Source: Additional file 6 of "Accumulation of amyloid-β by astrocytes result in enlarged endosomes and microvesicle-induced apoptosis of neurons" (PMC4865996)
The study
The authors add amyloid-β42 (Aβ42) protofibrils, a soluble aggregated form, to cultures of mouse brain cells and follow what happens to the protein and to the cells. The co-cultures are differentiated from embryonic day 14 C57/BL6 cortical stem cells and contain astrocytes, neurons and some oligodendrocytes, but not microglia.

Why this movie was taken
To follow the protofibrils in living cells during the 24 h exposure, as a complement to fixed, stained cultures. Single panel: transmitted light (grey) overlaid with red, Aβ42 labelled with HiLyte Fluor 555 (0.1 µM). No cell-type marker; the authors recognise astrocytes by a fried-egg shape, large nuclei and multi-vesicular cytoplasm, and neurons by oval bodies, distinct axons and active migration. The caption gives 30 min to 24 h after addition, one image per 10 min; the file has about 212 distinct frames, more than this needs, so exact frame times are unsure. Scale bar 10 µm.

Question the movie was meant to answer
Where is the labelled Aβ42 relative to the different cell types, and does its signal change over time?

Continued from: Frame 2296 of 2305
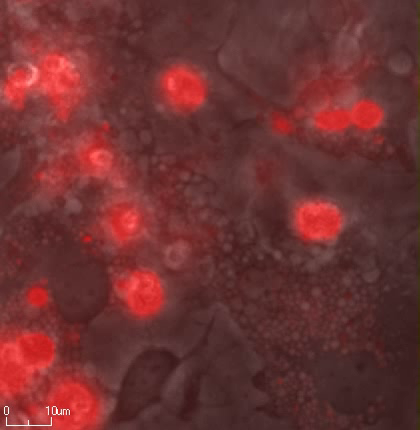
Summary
In this microglia-free culture, vesicle-rich, astrocyte-like cells appear to hold and move Aβ42 rather than visibly clear it. In the first image, HiLyte 555 was already concentrated in granular bodies about 7–11 µm wide, while many small vesicles carried faint signal. By frame 651 the cells had gathered several deposits into a Y-shaped mass; by frame 726 it had separated into distinct bodies, so contact had not meant fusion. From about frame 796, pale vacuoles enlarged on both sides of the deposits and appeared to merge, forming a nearly unlabelled space almost 60 µm wide by frame 1061. It is probably a giant vacuole, though a blister in or beneath thin cells is possible. It later shrank and folded, and vacuole-packed cytoplasm took its place by frame 1826. Deposits then moved with the cells or sheets carrying them, some at about 10–15 µm/h. At the end, compact deposits were still bright, and a neighbouring astrocyte still held faintly labelled vesicles around its probable nucleus. The file holds 97 separate images: about 16 h at the stated 10 min interval, about 24 h only if they were further apart.

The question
The movie answers this partly. Most label lies in and among astrocyte-like, vesicle-packed cytoplasm (frames 1, 651, 1061 and 2296). The few probable neurons and processes carry little, even when one glides past a bright deposit (frames 651 to 700) or between labelled cells (frame 1325). The signal is redistributed throughout, with no clear net loss: compact deposits remain similar in size and bright in frames 1586 and 2296. However, the deposits reach the display's ceiling, so partial loss would be hidden. Dimming often reversed or came with blur, so it probably reflects defocus. Deposits crossed the field's edges, and no cell-type marker or depth series proves uptake. Lasting fluorescence also cannot show that the peptide is intact. Retention is supported, and the same group reports storage rather than degradation in astrocytes (PMC5875007); internalisation and absence of degradation are not proven here. The first loading is not captured: a companion recording captioned as starting at 24 h begins weakly labelled and brightens, so the two files' times may be interchanged.

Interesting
1. Large fluid spaces grow as smaller ones disappear, yet carry little label (frame 1061). They may be macropinosomes, swollen endolysosomes or, less likely, blisters; the study's other captions describe giant vacuoles of about 50 µm fusing and collapsing in its astrocytes. I am sure of the growth, fairly sure of vacuoles, unsure of any link to Aβ42. Test with untreated controls, fluid-phase dextran, membrane and LAMP1 markers, and confocal stacks.

2. Deposits touch for long periods, then separate intact (frames 651 to 726). They may be stiff aggregates or membrane-separated compartments. I am confident about the separation, not the cause. Two-colour Aβ42 pulses, FRAP and correlative electron microscopy would test content exchange and boundaries.

3. Label occurs in two forms: bright, cell-sized bodies, already present at the start, and faint small vesicles (frames 1 and 2296). The bodies could be dead cells that bind Aβ42, rather than stores built by vesicle uptake: astrocytes in similar cultures engulf whole corpses and keep them for days (PMC3312890), and in the companion recording such bodies are visible before they are heavily labelled. I am moderately sure the forms differ. Imaging before addition, with DNA, caspase and lysosomal markers, would distinguish their origins.

